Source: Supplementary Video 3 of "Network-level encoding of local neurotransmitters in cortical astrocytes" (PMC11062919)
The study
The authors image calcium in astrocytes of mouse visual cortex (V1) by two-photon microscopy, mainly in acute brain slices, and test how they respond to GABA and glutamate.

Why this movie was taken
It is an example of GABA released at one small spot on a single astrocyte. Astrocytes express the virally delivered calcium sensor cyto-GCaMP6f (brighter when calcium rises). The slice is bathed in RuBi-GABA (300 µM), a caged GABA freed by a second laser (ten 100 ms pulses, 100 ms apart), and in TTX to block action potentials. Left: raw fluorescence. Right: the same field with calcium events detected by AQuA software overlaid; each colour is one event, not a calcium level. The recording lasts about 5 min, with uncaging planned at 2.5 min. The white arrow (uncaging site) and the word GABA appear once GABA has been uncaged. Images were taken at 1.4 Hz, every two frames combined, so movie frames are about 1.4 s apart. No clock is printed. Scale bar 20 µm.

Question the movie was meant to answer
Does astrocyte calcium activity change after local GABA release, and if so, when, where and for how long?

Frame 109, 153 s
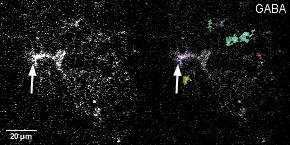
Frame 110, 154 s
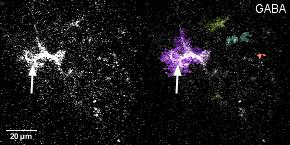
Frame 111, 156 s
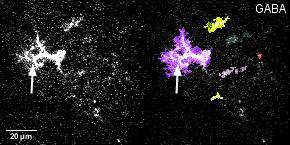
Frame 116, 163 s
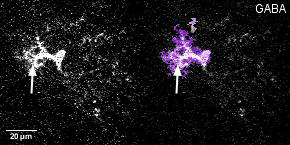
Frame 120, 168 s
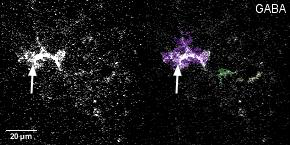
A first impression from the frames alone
The uncaging-site process settles on a minutes-long raised plateau while the rest of the response recovers. Calcium sensor signal rises at the site at about 151 s. The soma, fine processes and connecting process then recover, and the bright segment shrinks back toward the site (175, 188, 198 s). By the earlier measurements, the site still holds about three times its pre-uncaging brightness at 300 s, without clear new peaks. Free GABA from a brief point release should be diluted or taken up within seconds. A plateau this long therefore implies latched local signalling (for example store-operated calcium entry or lasting IP3), mild laser injury, or a local change in sensor or membrane. The shrinkage toward the laser spot keeps injury plausible. The cause is inference; the persistence is seen.

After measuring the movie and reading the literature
A bright mark stayed where the laser struck
In one astrocyte, a small hook-shaped segment stayed bright at the spot where a laser freed GABA while most of the cell dimmed again, and a similar hook is present at the start of the same cell's glutamate movie, recorded more than 20 minutes apart and probably later; a lasting change made by the laser is the likeliest cause but is untested.

The tests that would name the cause are missing: laser-only pulses at this spot, an inert colour, receptor block at the spot, and the recording order for this cell. What follows concerns one cell.

The observation is real. After GABA uncaging the site rises from 25 to about 180 units and ends near 84, about 3.4 times baseline, while stalk, fine arbor, upper process and soma return to baseline. Arrow, drift, focus and background do not explain it. Clipping makes values lower limits. A very slow decay fits as well as a plateau.

The most useful evidence lies in Video 4, glutamate uncaging on the same astrocyte. Before any glutamate is released there, a bright hook about 5 um across sits on the GABA site. Its outline matches the end of the GABA movie (0.82) better than the GABA baseline (0.34), and no other scanned place pairs this way. The paper puts such recordings more than 20 minutes apart, with washout. The clean GABA baseline and the drift direction suggest that GABA came first, but the authors alternated the order and do not state it here.

If so, the segment stayed bright for over 20 minutes, which lingering GABA cannot easily explain. A local change made by the laser is the simplest account, at about 60%; stable fluorescence from near-infrared damage in brain is known (PMC4208781). This is inference. Several measurements go against it. The hook fades about 5% per minute in the Video 4 baseline while the soma brightens. It rises about 1.3 times with the glutamate response. No bleb or hole is resolved. A neighbouring process stays about five times up after glutamate in the same movie, so living process can stay elevated for minutes. Latched calcium signalling therefore remains possible, at about 20%.

It did not recur: none of three other uncaging movies shows a steady site-only plateau after its own release. The other GABA movie has no bright site, and the network glutamate site falls and re-rises.

The paper reports prolonged increases near the site; I found no site trace and no mention of the hook. Its laser-only control (46 cells, no change) speaks against a general laser effect, but averages whole cells and could miss an 11 um2 spot. Network figures were not all opened. The practical point is narrow: in this one example cell, the glutamate recording probably began with a mark left at the GABA site.

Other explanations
Exclusive shares with the 60% above. (1) Sustained calcium in a living segment (lasting IP3, store-operated entry), about 20%. For: follows process shape, relaxes slowly, still moves during the glutamate response, nearby process stays high after glutamate. Against: would have to survive more than 20 min and washout if GABA was first; absent in the other GABA movie. One-colour GCaMP cannot separate it from injury. (2) Slow normal recovery unfinished at 300 s, about 8%: fits Video 3 alone (the slow-decay fit ties), not the Video 4 hook if GABA came first. (3) Glutamate recorded first, hook lost and then recreated, about 8%: order is not stated; needs the same shape twice. (4) Focus or drift, about 2%: off-site structure unchanged. (5) Lingering GABA, about 2%: released transmitter in the paper (GluSnFR, for glutamate) lasts 0.5-1 s. Within the 60%, photoproduct and injury are not separable; PMC4208781 supports stable green fluorescence from 781 nm damage, but treats below 10 mW as generally safe.

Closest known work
Nearest opened, PMC4208781 (passages): multiphoton irradiation at 781 nm makes stable 500-550 nm fluorescence in brain tissue, a marker of photodamage; same kind of lasting local brightening, but label-free, scanned and typically at higher power. PMC11062919 (source, opened): same cell, prolonged increases near the site stated in general, no plateau trace, no mention found of the hook in Video 4. PMC7481337 (passages): lethal laser hits raise calcium in neighbouring cultured astrocytes with 25-60 s half-recovery; it cites a 3 h elevation after laser injury in vivo. PMC9102536 (passages): GABA from interneurons gives sustained astrocyte microdomain activity in visual cortex; activity, not a fixed segment. PMC12257579 (keyword search only, no match). PMC4575167 (abstract in search only): GCaMP green-to-red conversion, wrong direction. PMC1301407 not available. Left as new: only the link between the end of Video 3 and the baseline of Video 4 in one cell.

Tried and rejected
Arrow overlay bleed; drift and focus; duplicated frames, none; display rescaling within the movie; chance bright spot elsewhere. A fixed mark was sought in Videos 5 and 6 and not found: in 5 the site reads 94 before and 91 late; in 6 it goes from 75 to 353, falls to 114, then returns to about 300. Searches found no published site-locked plateau after GABA uncaging, a limited test. Dropped from my first version: 'no slow fluctuation', and 'scar' as a finding.

